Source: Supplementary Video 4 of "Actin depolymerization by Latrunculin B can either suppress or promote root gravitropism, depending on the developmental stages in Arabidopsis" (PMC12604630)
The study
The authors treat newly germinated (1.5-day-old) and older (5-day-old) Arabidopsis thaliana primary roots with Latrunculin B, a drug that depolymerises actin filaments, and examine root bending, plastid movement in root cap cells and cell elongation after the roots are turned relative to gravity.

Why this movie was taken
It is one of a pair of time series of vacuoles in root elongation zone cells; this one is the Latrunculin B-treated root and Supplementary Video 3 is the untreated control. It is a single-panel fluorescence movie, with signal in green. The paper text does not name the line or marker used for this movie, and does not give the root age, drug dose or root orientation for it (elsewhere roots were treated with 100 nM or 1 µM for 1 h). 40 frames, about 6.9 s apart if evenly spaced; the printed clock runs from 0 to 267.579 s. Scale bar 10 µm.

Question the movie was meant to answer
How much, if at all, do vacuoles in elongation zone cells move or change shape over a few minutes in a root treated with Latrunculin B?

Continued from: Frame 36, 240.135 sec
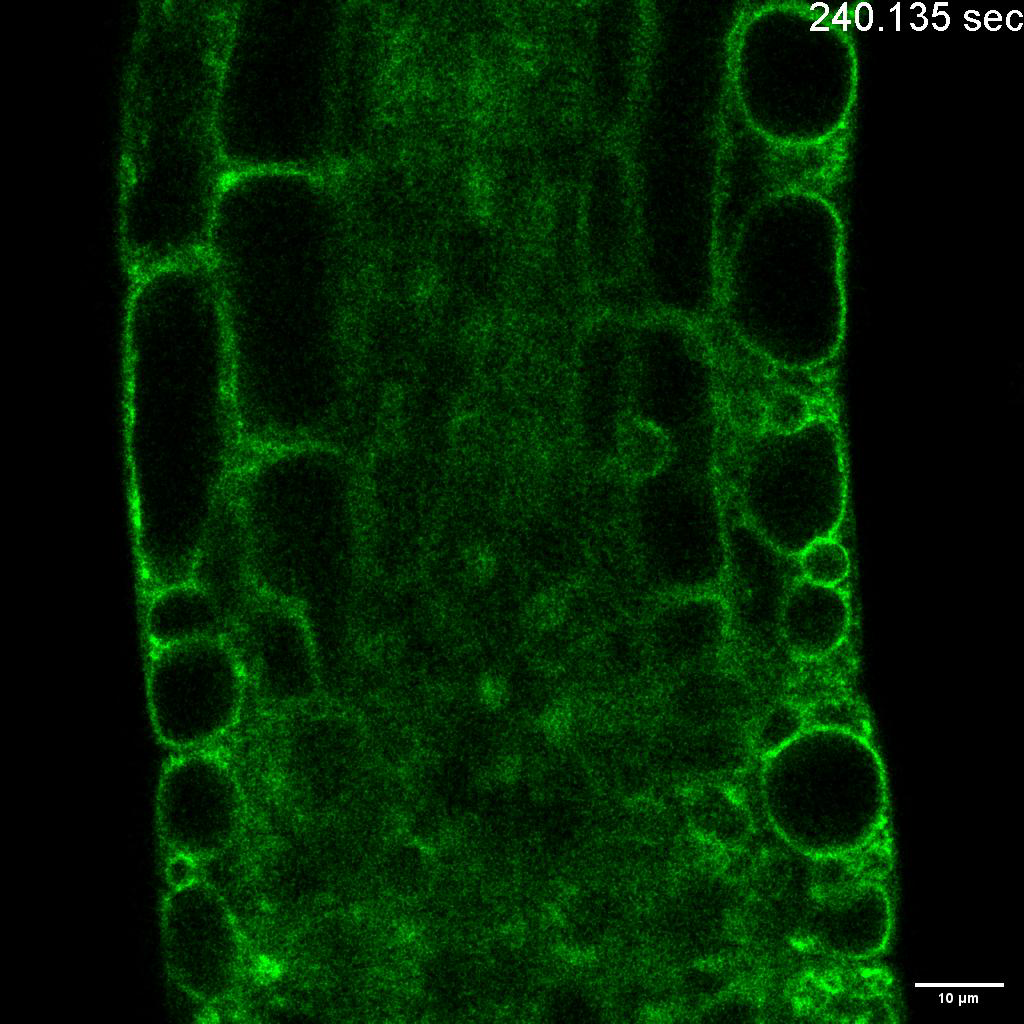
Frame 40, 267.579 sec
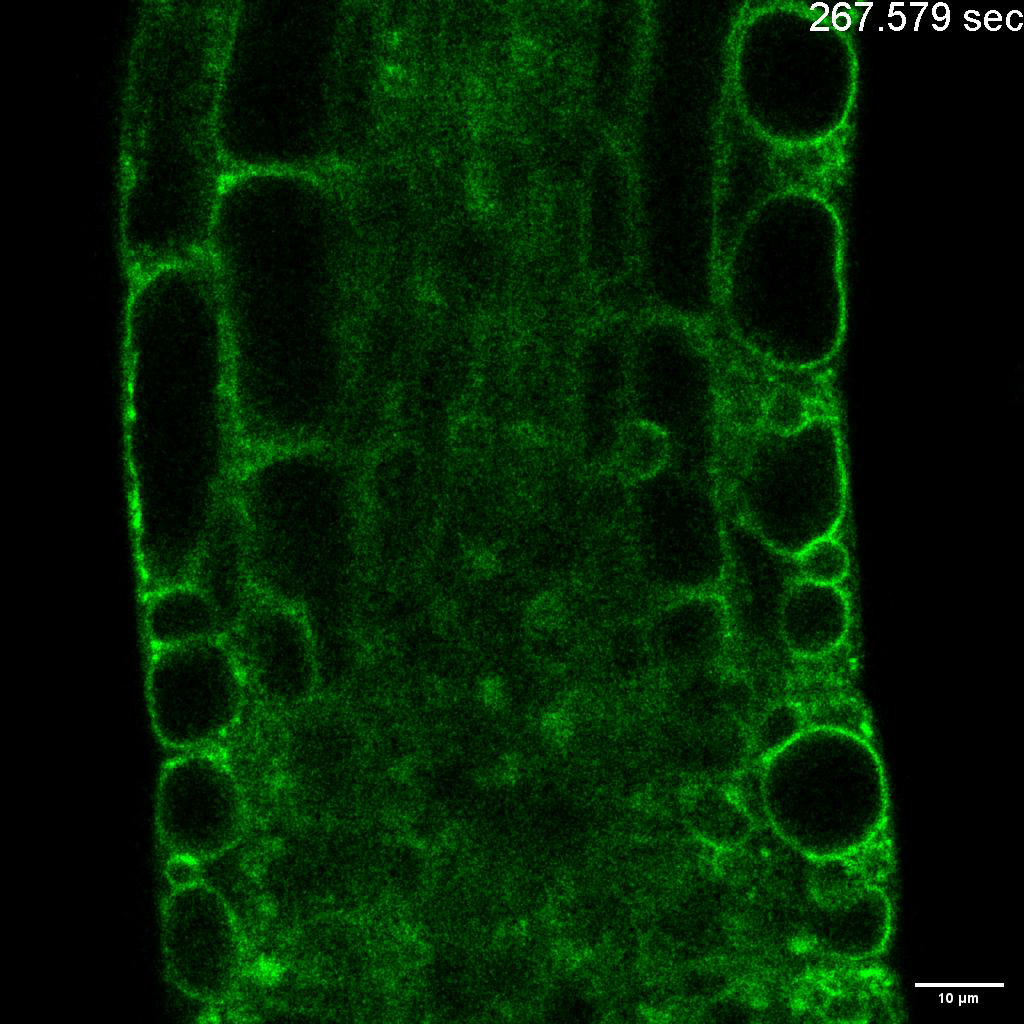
The vacuoles finish the series in nearly the arrangement they began with: the same vacuoles touch the same neighbours, and none has fused. The cortical dome, the opposite cortical tonoplast and the compartment inside the largest sphere remain at their sites. In that sphere's epidermal file, the small vacuole pressed against the indented one is still about 5 µm across with a separate lumen; a slightly pointed outline at the last time point is no more than earlier single time points show.

Over 4.5 minutes, then, membranes change slowly by about a micrometre, without visible streaming or long-range transport. Weak actomyosin forces would fit, but turgid packing and developmental stage could also explain the stability; only comparison with the untreated root can tell. The stillness is not growth arrest. Both flanks and the cortex are displaced tipward by amounts that increase toward the tip, amounting to roughly 0.6% stretch over four minutes, or about 9% per hour. That resembles the 8.6% per hour measured elsewhere 150 µm behind the quiescent centre of an untreated root, where elongation is just accelerating (PMC10671601). The largest vacuole has lengthened about 0.5 µm at constant width. Elongation of the tissue is therefore the likeliest reading.

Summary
Root cells elongate as water uptake enlarges their vacuoles and turgor stretches the wall. In other work, actin and myosin help shape the tonoplast and drive streaming, and Latrunculin B leaves late meristem cells with rounder, smaller main vacuoles (PMC8716943). Here the unnamed marker probably outlines the tonoplast in a Latrunculin B-treated root, in cells ranging from several separate vacuoles to one that nearly fills the cell.

From 0 to 267.579 s, the large vacuoles kept their contacts and nearly the same shape. I saw no fusion, streaming or long-range transport. Small membranes changed slowly: a cortical vacuole became more fully outlined as an oval by about 103 s and squarer by 171.525 s, a bright knot on the indented epidermal vacuole faded by about 137 s, and a compartment inside the largest sphere, present from the start, gained a clearer outline around 137 s. The cortical dome stayed an arc about 6 µm across. Beneath this, the tissue stretched tipward throughout.

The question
Over 4.5 minutes, large vacuoles change little. Those nearest the probable tip move tipward by up to about 0.9 µm, those at the far end by 0.1–0.2 µm, and the largest lengthens from 13.9 to 14.4 µm. Small vacuoles keep their sites and slack membranes shift by about a micrometre over tens of seconds. Differences between successive time points are no larger than image grain, so I find no fast wobble.

The untreated root (Supplementary Video 3) behaves differently. Membrane folds, strands and granular cytoplasm rearrange visibly within about 7 s, and membranes reshape over many micrometres, although the cell borders stay nearly still. The treated root is therefore far quieter inside its cells, which fits loss of actin-driven movement. It is one root of each kind, and the control cells are mostly longer, with single large vacuoles, so developmental stage is a confounder. Neither movie reports actin, and depth movements are hidden.

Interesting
Tipward displacement increases toward the tip on both flanks, roughly 0.6% stretch over four minutes, or about 9% per hour. Uniform drift cannot make a gradient, and the root does not widen as a change of magnification would require. This is probably continuing elongation despite treatment; an untreated root elongated at 8.6% per hour 150 µm behind its quiescent centre (PMC10671601). Confidence is moderate, because the largest vacuole stretches faster than the tissue average and could be tilting. Tracking wall landmarks with a plasma-membrane marker over 30 minutes would test it.

The cortical dome and the compartment inside the largest sphere persist at fixed sites. I am confident of the persistence, but not of its cause. The dome's interior is brighter than the vacuole lumen, so it may be tonoplast over a nucleus or a bulb. Fast z-stacks with tonoplast, nuclear and actin markers would tell.

The two epidermal flanks differ in vacuole form at similar positions, and touching vacuoles stay separate. In other roots, hair-forming files have smaller vacuoles than non-hair files (PMC4384535), but developmental stage or limited fusion could also explain this; confidence is low. Cell-identity reporters and longer imaging with and without the drug would help.

